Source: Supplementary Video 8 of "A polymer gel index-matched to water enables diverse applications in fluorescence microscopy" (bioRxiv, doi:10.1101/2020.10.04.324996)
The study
The authors test BIO-133, a UV-curable polymer with a refractive index close to that of water, as a material for mounting and imaging living samples, including cultured cells, Drosophila tissue and C. elegans.

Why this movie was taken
It is a calcium recording from the head of a C. elegans larva (strain AML32; exact larval stage not given) embedded in a cured disk of BIO-133. No stimulus is described. Neuronal nuclei carry GCaMP6s (brighter when calcium rises) and TagRFP (reference for tracking), both driven by the pan-neuronal rab-3 promoter. Left: GCaMP channel in grey, a lateral maximum intensity projection of single-view light-sheet (diSPIM) volumes of 28 slices, 1 µm apart. Right: segmented, tracked nuclei drawn as spheres; sphere size gives dR/R, the change in GCaMP/TagRFP ratio relative to each nucleus's own baseline (key: 0.2 or less to 2 or more). The meaning of the sphere colours is not stated. 250 volumes, 0.25 s apart; the clock runs from 0.0 to 62.2 s. Scale bar 10 µm.

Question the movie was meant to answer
Can individual neuronal nuclei be followed in an embedded larva, and does their calcium signal change over time, in which nuclei and when?

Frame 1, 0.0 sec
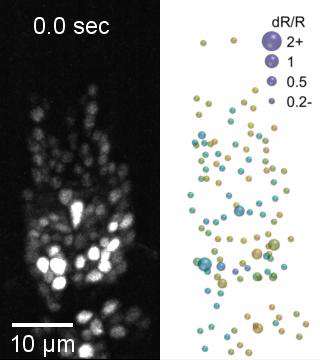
This is the head nervous system of a C. elegans larva, in which most of the animal's neurons form ganglia around the pharynx and send processes into the nerve ring, the main synaptic neuropil. Worm neurons often signal with graded depolarisations; calcium enters through voltage-gated channels, and the nuclear signal follows cytoplasmic calcium with some smoothing and delay. GCaMP6s reports that calcium, while TagRFP helps separate it from expression level and movement. In other whole-brain recordings, immobilised worms still produce spontaneous, coordinated activity across sensory, inter- and motor neurons, so the test here is whether such activity can be followed cell by cell in an embedded larva.

At the start, activity looks sparse. Most tracked nuclei sit at 0.2 or below, including nearly all of the files running toward the nose (probably the tapered end). A few are raised: one in the posterior part of the main cluster near 1, several neighbours across that cluster, and the wedge-shaped nucleus farther forward, more modestly. Raw brightness alone is misleading. Two adjacent, equally saturated posterior nuclei differ clearly in dR/R, and a very bright nucleus in the separate rear group is near baseline, probably reflecting high reporter expression. One time point cannot show whether the raised cells are rising, falling or holding steady.

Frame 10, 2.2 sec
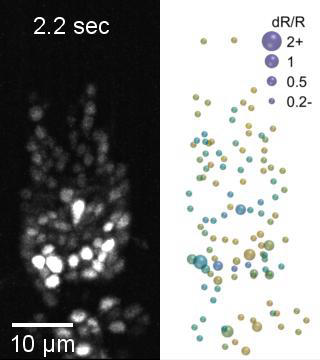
Most neurons hold their calcium level over these two seconds, while one cell in the separate rear group appears to become active. Its tracked nucleus is near baseline until about 0.8 s, rises to roughly 0.5 by 1.0 s, grows further by 1.5 to 2.0 s, and is a little smaller at 2.2 s. A brighter GCaMP nucleus now lies at the matching place, although the scale label partly hides it. That fits a depolarisation that opens calcium channels, but this region also shifts, so a change of tracking or slice sampling could contribute.

The posterior cell near 1, its raised neighbours and the wedge-shaped nucleus stay elevated, which suggests sustained states rather than brief transients; GCaMP6s's slow decay also smooths fast changes. The anterior files remain quiet.

The posterior ganglia shift by about 1 µm, more than the nose end, so the embedded head still flexes slightly, probably through muscle contraction.

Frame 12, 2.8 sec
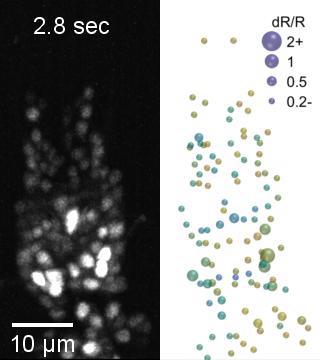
The head muscles are probably contracting: the posterior part of the main neuronal cluster is carried rearward by about 1.5 to 2.5 µm in half a second, while the nose-end nuclei move less than 1 µm. The gap to the rear group narrows, and two bright posterior nuclei now overlap, so the cured polymer restrains the larva without stopping it from flexing or retracting.

This movement makes many calcium changes uncertain. The posterior nucleus near 1 falls to about 0.2, mostly in the last quarter-second, faster than GCaMP6s normally decays, while its neighbour on the same flank grows. Probably the tracker swapped or misplaced closely packed nuclei. The rear-group rise I read as depolarisation also vanished within one volume, so it was more likely a tracking or sampling error.

The opposite flank is no clearer. GCaMP brightens in a second nucleus there and dR/R climbs toward 1 in two touching neighbours, but the neuron just medial to them, steady near 0.7 until now, falls to about 0.3 in the same two volumes. Opposite jumps in packed cells during a contraction fit mixed sampling better than real depolarisation. The wedge-shaped neuron stays near 0.5 throughout.

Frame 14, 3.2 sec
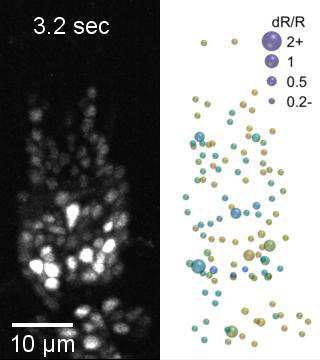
The head is relaxing or being pulled forward again. The posterior part of the main cluster moves back toward the nose by about 1 to 2 µm, mostly in the last quarter-second, and the two overlapping posterior nuclei separate. Opposing muscle activity or elastic recoil of the body and polymer could do this.

Several ratios now return to where they were before the contraction. The posterior neuron near 1 is back at its usual place with dR/R about 1.1, so its brief loss was probably a tracking error. On the opposite flank, the medial neuron climbs from about 0.3 to 0.7 as its GCaMP re-brightens, but 0.7 is the level it held until 2.2 s. That is better explained by restored sampling than by new calcium entry. The rear nucleus of the opposite-flank pair dims and falls from above 1 to about 0.4 within one volume, too fast for GCaMP6s decay, while the forward one settles near 0.7.

The wedge-shaped neuron dips and recovers without an obvious loss of GCaMP, which argues for a sustained calcium state.

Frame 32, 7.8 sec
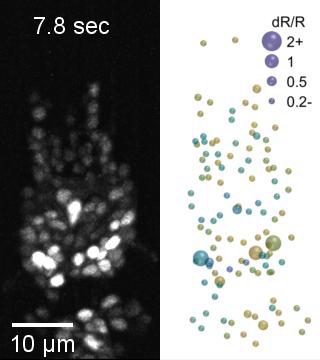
Several neurons raise or hold their calcium together while the head is nearly still. The forward neuron of the group opposite the nucleus near 1 climbs from about 0.7 to 1.3, the medial one from 0.7 to 1.1 by 7 s, and the strongest neuron on the other flank from about 1.1 to 1.3. Each track stays on the same bright nucleus, so tracking error is less likely here than during the contraction. A rise lasting seconds fits prolonged depolarisation with steady calcium entry, and rising together suggests shared synaptic input or gap-junction coupling, though neither is shown here.

Just behind the strongest neuron, another reaches about 0.5 by 4.0 s and holds there while its GCaMP signal looks stronger, so it is probably active. A neuron in the rear group also holds near 0.6 to 0.7, which makes it a plausible sustained state rather than a flicker.

The wedge-shaped neuron declines modestly. An anterior nucleus jumps repeatedly between baseline and about 0.6 within single volumes, too fast for calcium, so it is probably measurement noise. A nucleus nearer the nose rises slowly from about 6 s to 0.4 as its GCaMP brightens, so it is probably depolarising.

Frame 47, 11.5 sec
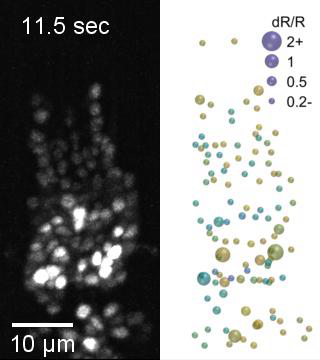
For about three seconds the active neurons hold their calcium states, then the head contracts again. Until 10.8 s the forward neuron of the active group stays at 1.3 to 1.5, the medial one near 1 and the strongest neuron on the other flank near 1.5, fitting prolonged depolarisation. The medial and strongest neurons then drop, to about 0.6 and 0.9 by 11.5 s, in step with the contraction, so movement explains this better than calcium clearance.

At the nose, two neurons on opposite sides become active almost together: one climbs from about 0.4 to 0.75 and the other from 0.25 to 0.65 by about 10 s, and GCaMP brightens in both. Little movement there makes this slow rise credible. They may be a left-right pair sharing input, but that is only a guess. A bright rear-group neuron also climbs, from baseline to about 0.4, before the contraction begins.

Between 11.0 and 11.5 s, the posterior flank near the strongest neuron shifts rearward about 3 µm, the other flank about half as far, and the nose hardly at all, probably through uneven head-muscle contraction. Sudden large values in that flank and elsewhere in the rear group may therefore be tracking errors. The wedge-shaped neuron had already eased to about 0.4 before falling to 0.3.

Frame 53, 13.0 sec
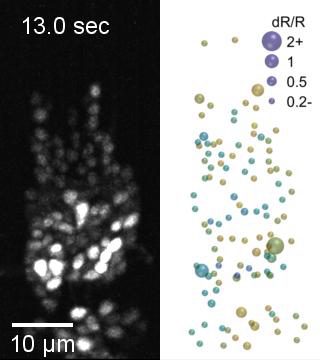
The head finishes its contraction and then relaxes. The posterior flank near 1 slips slightly farther back by 11.8 s, creeps forward, then moves faster after 12.5 s, recovering about 2 to 3 µm, while the opposite flank recovers less and the nose stays almost still. Muscle relaxation plus elastic recoil of body and polymer would explain this.

Two neurons stay raised through the movement. The active group's forward neuron dips to about 1 and ends near 1.5, and the strongest neuron on the other flank stays at 0.8 to 1, consistent with prolonged depolarisation. Their medial neighbour reads only 0.2 to 0.4 while the tissue is displaced, with dimmer GCaMP. It fell abruptly with the contraction rather than drifting down, so altered sampling is more likely than calcium clearance. At the nose, one neuron climbs from about 0.6 to 0.85 while nearly motionless, so a slow calcium rise is plausible. The bright rear-group neuron that began rising before the contraction reaches about 0.6, which also looks like real activity.

Another rear-group value disappears within half a second, supporting a tracking error. A large value just forward of the strongest neuron collapses during the fast recoil, so it remains doubtful. The wedge-shaped neuron stays near 0.3.

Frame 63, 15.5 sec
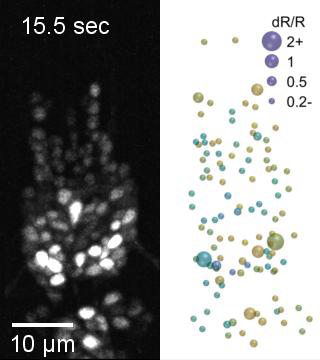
As the head relaxes, neurons on both flanks return to about the calcium levels they showed before the contraction. The medial neuron climbs from about 0.4 to 0.8 by 14 s, mostly within the first second, as GCaMP brightens in the same nucleus. The strongest neuron on the other flank recovers over the same time from about 1 to above 1.5. Both had dropped with the contraction, so restored sampling explains much of these rises, and a new depolarisation is not required. The forward neuron stays above 1, consistent with steady depolarisation. A nucleus just behind it dims and falls from about 0.6 to baseline, but it lies in a crowded, deforming row.

On the strongest neuron's flank, the saturated nucleus beside it rises late to about 0.6, and one behind it to about 0.45. Both sites had been raised before the contraction, so these too may be returns.

A rear-group track rises by 13.8 s and then decays over about a second, like a calcium transient, but the rear group swings sideways by more than 1 µm and back in just this time, so changed sampling is likelier. The bright rear-group neuron holds near 0.6 to 0.7 through the swing, as a real sustained state should. Both raised nose neurons hold steady.

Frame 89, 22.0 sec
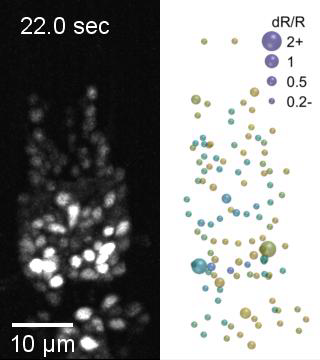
The active neurons divide: most hold their calcium while a few drift slowly up or down. The forward neuron stays at 1.3 to 1.7, the strongest neuron on the other flank near 1.6 and the bright rear-group neuron at 0.6 to 0.9, consistent with prolonged depolarisation. The medial neuron holds near 0.8 until about 18 s, reads 0.5 after a sideways shift of about 0.3 µm, returns to 0.6 to 0.7 and ends near 0.4 as the head moves again. Some loss of calcium is possible, but each step down coincides with movement.

Just ahead of the wedge-shaped neuron, another climbs gradually from about 0.3 to 0.5 while its GCaMP brightens steadily and without saturating, so slow depolarisation is credible there. The two nose neurons wind down together, one from about 0.75 to 0.45 and its opposite neighbour from 0.6 to 0.45. A matched rise and fall on opposite sides suggests a common drive, although none is shown.

In the last second the main cluster moves rearward and sideways by about 1 µm, more than the nose, probably through renewed muscle contraction. The rear group's brightest nucleus dims and recovers as its outline changes, so tissue movement or slice sampling may explain its fluctuation.

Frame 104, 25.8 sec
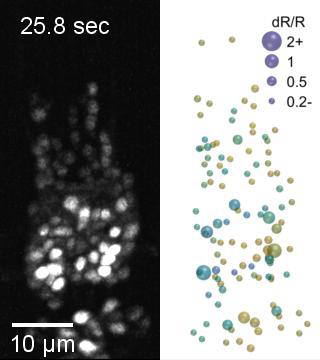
The head contracts again at the end of this interval, and several neurons seem to switch on with it. Between 25.5 and 25.8 s a few main-cluster neurons jump from near baseline to about 0.5 to 0.8. In other whole-brain recordings of immobilised worms, coordinated activity is read as motor commands (PMC6624016), but here the jumps arrive in the same volumes as a 1 µm sideways and rearward shift of the cluster. Compressing or displacing a neuron in a head bend can change its fluorescence without calcium (PMC8439659), so a movement effect is at least as likely.

One rise may be different. A dim nucleus about 2.7 µm nearer the nose than the medial neuron, at baseline until now, starts upward at about 25 s and reaches about 0.4 as its GCaMP brightens. I will call it the front-medial neuron.

Before the movement, the forward neuron and the strongest neuron opposite stay above 1, apart from a one-volume dip in the latter during the 22.5 s shift. The medial neuron returns to about 0.8 by 23.5 s, then eases to 0.6 and drops with the contraction. The neuron ahead of the wedge-shaped one reaches about 0.7. Two rear-group tracks rise from about 24.3 s without clear GCaMP brightening. Both nose neurons ease toward 0.3, consistent with calcium clearance.

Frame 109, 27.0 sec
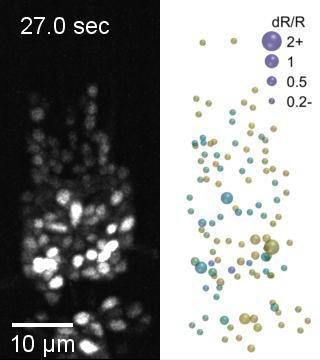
The head relaxes here, and most of the apparent group activation disappears with it. Between 26.2 and 26.5 s the main cluster swings forward and sideways by about 0.5 to 1 µm while the nose and rear group barely move, consistent with muscle relaxation plus elastic recoil. In that same volume, several neurons on both flanks and one near the nose drop from about 0.6 to 1 to near baseline, faster than GCaMP6s should decay, so those rises look largely like movement-driven tracking or sampling errors.

Two rises survive the recoil and are better candidates for depolarisation. The front-medial neuron keeps climbing, from about 0.4 to 0.6, while its GCaMP stays brighter than before the contraction. The neuron just ahead of the wedge-shaped one reaches about 0.8, continuing its earlier climb.

The active group's forward neuron stays above 1, and the strongest neuron opposite dips and returns to about 0.8, consistent with persistent activity. The medial neuron remains at only 0.2 to 0.5 although the cluster has largely moved back, so its calcium may now really be lower. The rear-group neuron that has been raised for many seconds stays near 0.7 in nearly still tissue, so it is probably real.

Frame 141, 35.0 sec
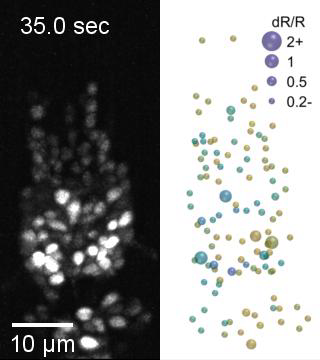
The set of active neurons is shifting slowly. The neuron just ahead of the wedge-shaped one holds near 0.8 to 0.9 and its GCaMP is brighter by 35.0 s, strengthening the case for sustained depolarisation. The wedge-shaped neuron is at baseline and its GCaMP loses its saturation over several seconds, so its earlier decline was probably real, with less calcium entry and continuing clearance.

The same contrast appears farther back. The front-medial neuron rises to about 0.7 by 28 s and stays there in nearly still tissue, with GCaMP clearly above its early level, so a prolonged depolarisation is likely. The medial neuron, one nucleus behind it, goes the other way, from about 0.4 to 0.2 or 0.3, so it is probably falling silent. The forward neuron eases from about 1.2 to 0.9. The strongest neuron opposite varies between about 1 and 1.4, drops briefly to about 0.5 near 34.5 s as its packed neighbours rearrange, and is back at 0.9 by 35.0 s, so that dip is doubtful.

The long-raised rear-group neuron declines from about 0.7 to 0.4 as its GCaMP dims, consistent with clearance. A nose neuron rises from baseline to about 0.45 only in the last quarter to half second, so it remains tentative.

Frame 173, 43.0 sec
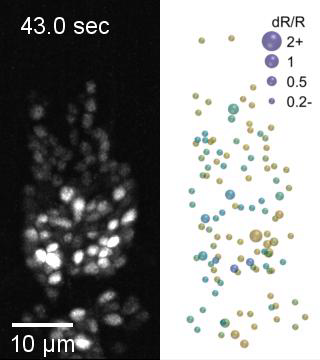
Activity is changing hands. Several neurons active earlier lose calcium together, starting at about 38 to 39 s while the head is nearly still: the neuron ahead of the wedge-shaped one falls from about 0.95 to 0.5 with dimming GCaMP, the forward neuron from 0.9 to 0.4, and the strongest neuron opposite from 1 to 0.5. Much of each decline precedes the bend after 41.8 s, so weaker drive plus calcium clearance is more likely than movement. A shared fall on both flanks could reflect a network-wide change, but no motor output is measured that would identify it.

Other neurons take the opposite course. A nose neuron switches on fast, from baseline at 34.5 s to about 1.4 by 35.8 s, and then eases to about 0.65. The nose barely moves and its faint GCaMP brightens and dims in parallel, as expected of a depolarisation followed by clearance. The front-medial neuron creeps from about 0.7 to 0.85. Just behind the forward neuron another nucleus reaches about 0.5, and forward on the same flank a dim one reaches 0.4 to 0.5 by 40.2 s. The medial neuron is at baseline.

After 41.8 s the main cluster shifts sideways by up to about 0.5 µm and the rear group about 1 µm the other way, suggesting a bend produced by uneven muscle contraction. Rear-group jumps during this bend remain doubtful.

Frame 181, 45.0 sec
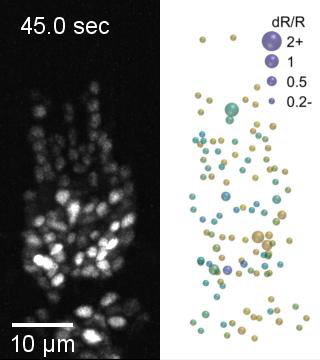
The head returns from its last sideways shift and then begins another bend after 44.2 s. By 45.0 s the rear group has swung sideways by about 1.2 µm, while parts of the main cluster move up to about 0.5 to 1 µm and others hardly at all. Uneven body-wall muscle contraction would produce this. Packed nuclei on the strongest neuron's flank rearrange and overlap, perhaps through slight rolling.

The slow changes continue through it. The forward neuron sinks from about 0.4 to baseline and the strongest neuron opposite to about 0.4, extending declines that began in still tissue. The front-medial neuron stays near 0.8, the one ahead of the wedge-shaped cell near 0.45, and the anterior flank neuron at 0.4 to 0.5, which supports real, graded calcium levels in each.

Other changes coincide too closely with movement. Rear-group values that had been raised during the sideways excursion drop toward baseline, so they probably reflected position more than calcium. A neuron beside the strongest one jumps to about 0.6, and a nucleus behind the front-medial neuron, toward the flank, rises similarly, both doubtful. The nose neuron fluctuates around 0.7 to 0.9, then reaches 1 only at the end, so renewed activation is tentative.

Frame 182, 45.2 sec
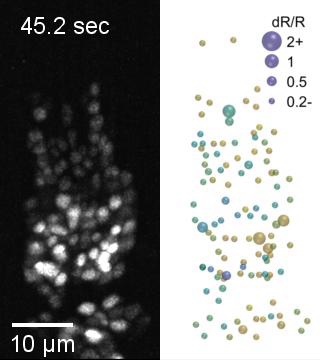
The head goes on bending, probably through uneven body-wall muscle contraction. In this single volume the main cluster slides rearward another 0.6 to 0.9 µm, the nose about 0.5 µm, and two saturated nuclei behind the medial neuron merge in projection.

Few of the calcium changes are convincing. The neuron beside the strongest one falls from about 0.6 toward baseline although that flank's GCaMP stays saturated, supporting a tracking or sampling error. Farther forward on that flank, a lateral neuron jumps to about 0.6. Its GCaMP does brighten, and it had read about 0.5 between 43.0 and 44.5 s, but real calcium entry needs the rise to persist once the head settles. On the other side, the anterior flank neuron jumps from about 0.4 to 0.7 in the same volume, which is also faster than its slow climb so far and may be a movement effect.

The front-medial and nose neurons stay at 0.8 to 1, consistent with sustained depolarisation, and the cell ahead of the wedge-shaped one remains near 0.45. The strongest neuron reads about 0.3, so its decline continues or its nucleus is poorly sampled here.

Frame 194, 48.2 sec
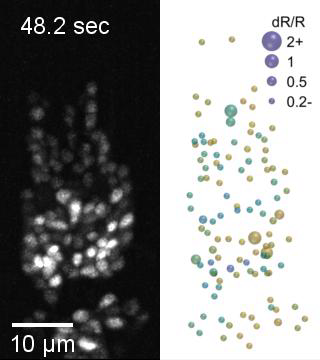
The head finishes contracting and then relaxes. The main cluster slips slightly farther rearward by 45.8 s, swings forward mostly by 46.2 s, then settles over the next half-second about 1 to 1.5 µm nearer the nose, while parts of the rear group move differently and the gap between them widens again. Muscle relaxation with elastic recoil fits this.

The calmer period after 46.8 s is the better test of activity. The front-medial neuron dips during recoil and then holds at 0.8 to 1, and the nose neuron stays near 0.8, supporting prolonged depolarisation. The forward and strongest neurons remain at baseline after the head settles, and bright nuclei on both flanks lose their saturation, so the earlier fall in activity was not just a movement effect. The cell ahead of the wedge-shaped one eases from about 0.45 to 0.25 with dimmer GCaMP, consistent with calcium clearance. Just behind the forward neuron, a nucleus now reads about 0.8, but without its own GCaMP brightening, so crowding leaves it tentative.

The lateral neuron that jumped at 45.2 s stays near 0.5 until about 47.5 s and is fading by the end, so its rise may be partly real. A nucleus at the outer edge of the strongest neuron's flank holds about 0.5, also uncertain because of crowding.

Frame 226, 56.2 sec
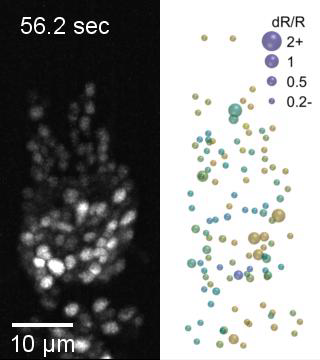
The head stays nearly still until 55.0 s, then bends and rolls. By 56.2 s the wedge-shaped neuron and parts of the main cluster have slid sideways while most of the rear group and posterior cluster move the other way by about 1 µm. Within both the nose files and the main cluster, some nuclei pass others in opposite directions, as expected if cells at different depths rotate together, probably under uneven body-wall muscle contraction.

The still period shows sustained depolarisation best. The front-medial neuron climbs from about 0.9 to 1.2 as its own GCaMP brightens further. On its flank, the anterior neuron climbs from about 0.5 to 0.75; its nucleus is dim and lies beside much brighter ones, so only the ratio supports it. The nose neuron eases to about 0.6 by 54 s and starts to recover just before and during the bend, perhaps through varying drive, and a nucleus just behind it reaches about 0.5. The forward, strongest and medial neurons and the cell ahead of the wedge-shaped one stay at baseline, and bright posterior nuclei dim further, so the old active set remains quiet. A posterior midline neuron drifts up to about 0.5, but without clear brightening.

A rear-group value raised at 53.5 s is gone by 55.0 s. Later jumps there, in an anterior neuron and beside the front-medial cell coincide with the roll, so they remain doubtful.

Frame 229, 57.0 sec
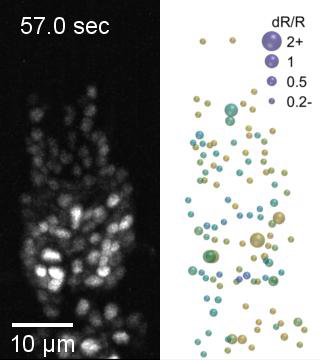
One neuron at the forward edge of the saturated group, on the strongest neuron's flank, appears to switch on. Its GCaMP brightens to saturation by 56.8 s and stays there, while dR/R at that site climbs from about 0.4 to near 1 over three volumes. Depolarisation-driven calcium entry would fit, and overlap alone should not brighten a maximum projection. However, two tracks converge on this nucleus, and rolling could change its sampling, so the rise must outlast the movement.

The bend continues: the main cluster slides sideways and about 1 µm rearward while rear-group cells move by up to nearly 2 µm, partly the other way, probably through uneven body-wall muscle contraction.

The front-medial, anterior flank and nose neurons stay near 1, consistent with sustained depolarisation. The front-medial cell's neighbours and the anterior neuron that jumped at 56.2 s fall to near baseline, supporting movement effects, and the medial neuron's GCaMP dims sharply although its ratio was already at baseline. The posterior midline neuron rises, then drops to about 0.35 within one volume, so its activity remains doubtful.

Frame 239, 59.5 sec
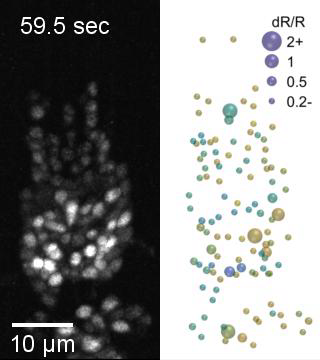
The head relaxes and then stays fairly quiet. Mostly by 57.5 s, the main cluster recovers about 0.7 to 1.3 µm forward and part of its sideways shift, while the nose moves about 0.5 µm. Rear-group cells shift unequally, some by nearly 2 µm and one slightly the opposite way, fitting a roll that unwinds through muscle relaxation and elastic recoil.

The neuron I suggested was switching on at 57.0 s fails that test: its GCaMP dims and dR/R falls to about 0.5 within two volumes, so movement better explains most of its rise. The medial neuron, just behind the front-medial one, regains its bright GCaMP during recoil but stays near baseline in dR/R, so the dimming was probably altered sampling.

The front-medial, anterior flank and nose neurons remain near 1 after settling, supporting sustained depolarisation. Two posterior midline tracks end near 0.5 to 0.6, but they fluctuate and lack clear GCaMP brightening, so their activation is tentative. A rear-group value drops and then climbs to about 0.9 in nearly still tissue, but the scale label crowds its nucleus, leaving it uncertain.

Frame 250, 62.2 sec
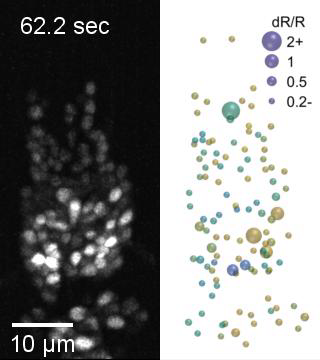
The neuron near the nose probably ends the recording with a further rise in calcium. Its dR/R climbs gradually from about 1.15 at 59.5 s to 1.2 to 1.4 by 60.5 s and about 1.7 at 62.2 s, with stronger GCaMP. Renewed depolarisation fits, because the climb starts before the head moves and the nose stays almost still. The front-medial neuron reaches about 1.3 and the anterior flank neuron stays near 0.9, consistent with continued calcium entry.

The head bends slightly around 61.0 to 61.2 s, when the forward main cluster shifts sideways by up to 0.5 µm while the rear group drifts by about 0.5 to 1 µm, probably through uneven muscle contraction. One saturated posterior nucleus dims sharply by 60.0 s and re-brightens from 61.2 s as its outline changes, so rolling or sampling explains it better than activity. Other posterior nuclei on both flanks also regain some brightness, but the forward and strongest neurons do not rise in dR/R. The rear-group value near 0.9 vanishes by 60.0 s, supporting a tracking error, and one posterior midline track still flickers.

Overall, a few neurons change calcium slowly and partly independently, and the active set at the end is largely different from that at the start; many abrupt changes follow head movement instead.

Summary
In the larval head, depolarisation admits calcium into neurons, and nuclear GCaMP6s follows with some delay. A small set of neurons is active at any time while most tracked nuclei stay near baseline, and this set changes over the minute. Early on, the forward and medial neurons of one flank, the strongest neuron opposite, the wedge-shaped neuron and rear-group cells are raised. Two nose neurons on opposite sides rise from about 6 to 10 s and return to baseline by about 26 s. The wedge-shaped neuron fades by about 23 s and the medial neuron by about 37 s. The neuron ahead of the wedge climbs from about 15 s to 0.9 by 30 s.

Between 38 and 46 s, that neuron and the forward and strongest neurons decline together, reaching baseline by about 48 s. A different set is then active: the front-medial neuron, which leaves baseline at 25 s and ends near 1.3; another nose neuron, which jumps to about 1.4 at 35.8 s, eases to 0.6 and ends near 1.7; and the anterior flank neuron, which reaches about 0.9.

The head also bends or retracts, probably through muscle contraction, then recovers, notably around 2.8, 11.5, 22.5, 26, 45 and 57 s. Many abrupt ratio changes coincide, including the apparent group activation at 25.8 s and the medial neuron's dips at 2.8 and 11.5 to 13 s.

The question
The movie answers partly. Many nuclei can be followed while the head is still, and some calcium signals do change. The best evidence is slow change in which unsaturated GCaMP and dR/R agree: the neuron ahead of the wedge going up and then down, the two nose neurons, the front-medial neuron and the fast nose onset at 35 s. The forward and strongest neurons' decline is probable, since their GCaMP is saturated until late, though it then dims. Continuous identity is not established: ratios jump within single volumes at 2.8, 3.2, 26.5 and 45.2 s. Crowding, saturation and the absence of a TagRFP view prevent checking every track. Neuron identities are not given.

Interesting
First, activity moves from one set of neurons to another around 36 to 48 s, mostly in still tissue. This could be a change of network state or unrelated drifts; confidence in the change is moderate to high, in a common cause low. In other work, immobilisation itself alters correlations between neurons (PMC8439659). NeuroPAL identification, longer recordings and synaptic-release mutants would test for coordination.

Second, the two opposite nose neurons rise and fall nearly together. They could be a left-right pair sharing input or gap junctions; I am fairly confident of the timing, not of any connection. Identification and silencing one cell would test it.

Third, the embedded head still makes brief contraction and recoil movements. These could be motor commands or responses to confinement; I am confident of movement, not its cause. Head bends can change fluorescence without calcium (PMC8439659), so calcium-insensitive GFP controls and paralysed animals would separate the two, and imaging motor neurons with muscle would show which leads.

